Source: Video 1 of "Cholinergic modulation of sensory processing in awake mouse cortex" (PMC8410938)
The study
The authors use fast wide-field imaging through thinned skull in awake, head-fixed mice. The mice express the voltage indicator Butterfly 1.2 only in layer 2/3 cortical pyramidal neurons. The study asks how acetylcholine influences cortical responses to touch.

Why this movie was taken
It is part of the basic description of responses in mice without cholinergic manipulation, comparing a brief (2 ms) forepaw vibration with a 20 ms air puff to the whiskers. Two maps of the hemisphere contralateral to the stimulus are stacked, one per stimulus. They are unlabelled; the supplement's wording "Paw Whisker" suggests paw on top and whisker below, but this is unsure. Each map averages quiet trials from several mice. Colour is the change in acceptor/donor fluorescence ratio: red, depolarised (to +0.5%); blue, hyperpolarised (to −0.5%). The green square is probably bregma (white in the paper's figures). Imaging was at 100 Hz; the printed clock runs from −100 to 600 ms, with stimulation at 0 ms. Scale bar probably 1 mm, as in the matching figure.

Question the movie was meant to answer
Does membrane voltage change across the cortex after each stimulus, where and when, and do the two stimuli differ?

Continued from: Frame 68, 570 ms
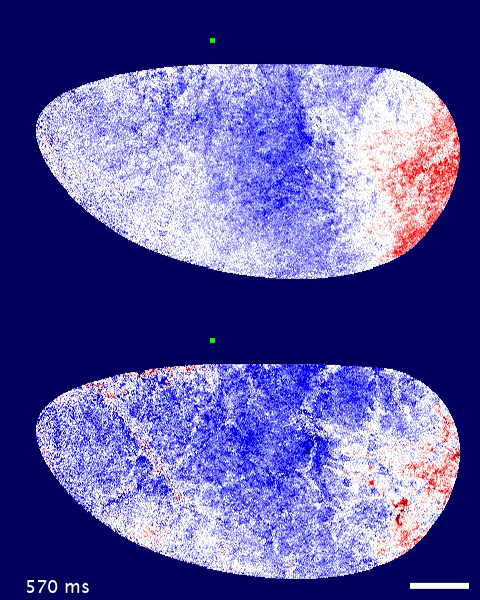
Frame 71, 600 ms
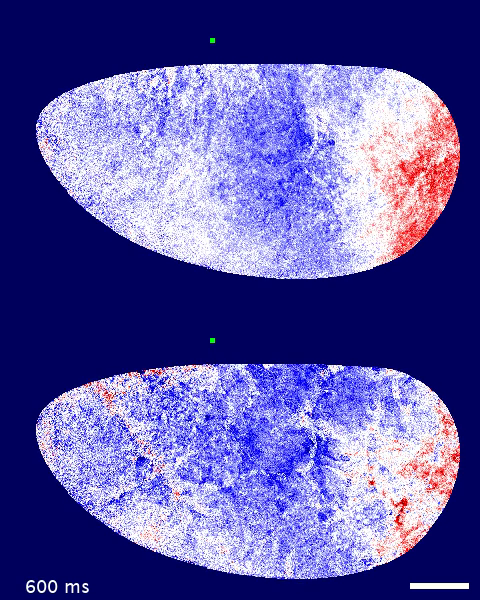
Layer 2/3 ends the recording still hyperpolarised after both touches, so whatever holds these cells below baseline outlasts the 600 ms sampled, but it begins to ease. After the puff, the easing runs through successive frames from 570 to 600 ms: central and posteromedial cortex loses about a tenth of its negativity, frontal cortex more, and posterior depolarisation partly returns, while barrel cortex hardly changes. Because distant areas shift together, returning thalamic or long-range drive, a change of brain state or an optical offset could all be responsible. After paw touch, central and forepaw cortex eases slightly over the last 20-30 ms. The texture change at 600 ms adds uncertainty only to the final frame.

After paw touch, a pale branching line beside a negative patch persists at the posterior edge of the central zone, matching the pair seen after the puff. A shared vessel explains this better than two different neuronal responses. Posterior depolarisation also persists, broader after paw touch.

The two touches therefore differ most clearly in their early excitation and in early frontal voltage. The later hyperpolarisation is broader and more alike, though blood-related or optical drift may contribute.

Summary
Layer 2/3 pyramidal neurons receive touch signals through brainstem, thalamus and layer 4, while interneurons limit their excitation and long-range axons link cortical areas. Before stimulation (-100 to -10 ms) these cells showed no organised touch response, only a slow drift, positive posteriorly and slightly negative in front. By 20 ms after stimulation each touch depolarised its own territory: presumed forepaw cortex in the upper map and barrel cortex, farther back and more lateral, in the lower. Both peaked around 50-60 ms. Frontal cortex was weakly depolarised after paw touch but largely hyperpolarised after the puff. Forepaw cortex returned near baseline by 140 ms; barrel cortex kept a faint remnant until about 220 ms. Posterolateral cortex hyperpolarised from 40 ms after paw touch, and by 250 ms negativity covered posteromedial and central cortex after both touches. Later, posteromedial cortex eased after paw touch while central and posterolateral cortex kept deepening to about 560 ms. After the puff, deepening was broader and included barrel cortex, then eased slightly from 570 ms. Lost thalamic or long-range excitation, or slow inhibition, could explain it. Posterior depolarisation persisted, stronger late after paw touch.

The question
The movie answers partly. Voltage clearly changes after both stimuli, and the early responses differ in place: 20-80 ms shows separate depolarised territories and opposite frontal changes, and 120-220 ms shows the slower decline in barrel cortex. Positions support paw above and whisker below, without proving it. The later negativity (250-600 ms) is broader and more alike, yet stronger frontally after the puff. Whether touch causes it is uncertain, because its spatial pattern resembles the drift already present before stimulation (correlation about 0.65-0.75), whereas the 50 ms response does not. Vessel-like lines also point to movement or blood-related contributions; since vessels differ between mice, a few animals may dominate the averages. Visually evoked blood-volume signals start only about 0.4 s after a stimulus (PMC5883328), making them an unlikely cause of the earliest negativity. Without unstimulated trials or error estimates, variability cannot be judged, and stimuli differing in duration and type prevent attributing every difference to body part.

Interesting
First, paw touch hyperpolarises posterolateral cortex, including much of the whisker territory, from 40 ms, while forepaw cortex is still depolarised. The control maps in the study's other forepaw movies show it too. This could be cross-territory suppression; I am fairly confident in the pattern, less in the mechanism. Intracellular recordings of layer 2/3 cells in barrel cortex during paw touch, with selected interneurons silenced, would test it.

Second, late negativity is weaker in the territory just excited than in central cortex: barrel cortex after the puff and forepaw cortex after paw touch, from 300 ms onward. This could mean widespread loss of excitation rather than local inhibition. In other work, barrel cortex of awake mice simply repolarised to baseline after a contralateral puff (PMC6086870). My confidence is low to moderate; thalamic recordings, GABA-B blockade and a voltage-insensitive control indicator would help.

Third, posterior depolarisation starts before touch but later becomes broader after paw touch than after the puff. Rising arousal is one candidate, since it first depolarises primary visual cortex and hyperpolarises barrel cortex in mice with this indicator (PMC5883328), but the signal may be optical. I am unsure; unstimulated trials, pupil tracking, darkness and posterior electrode recordings would separate these.

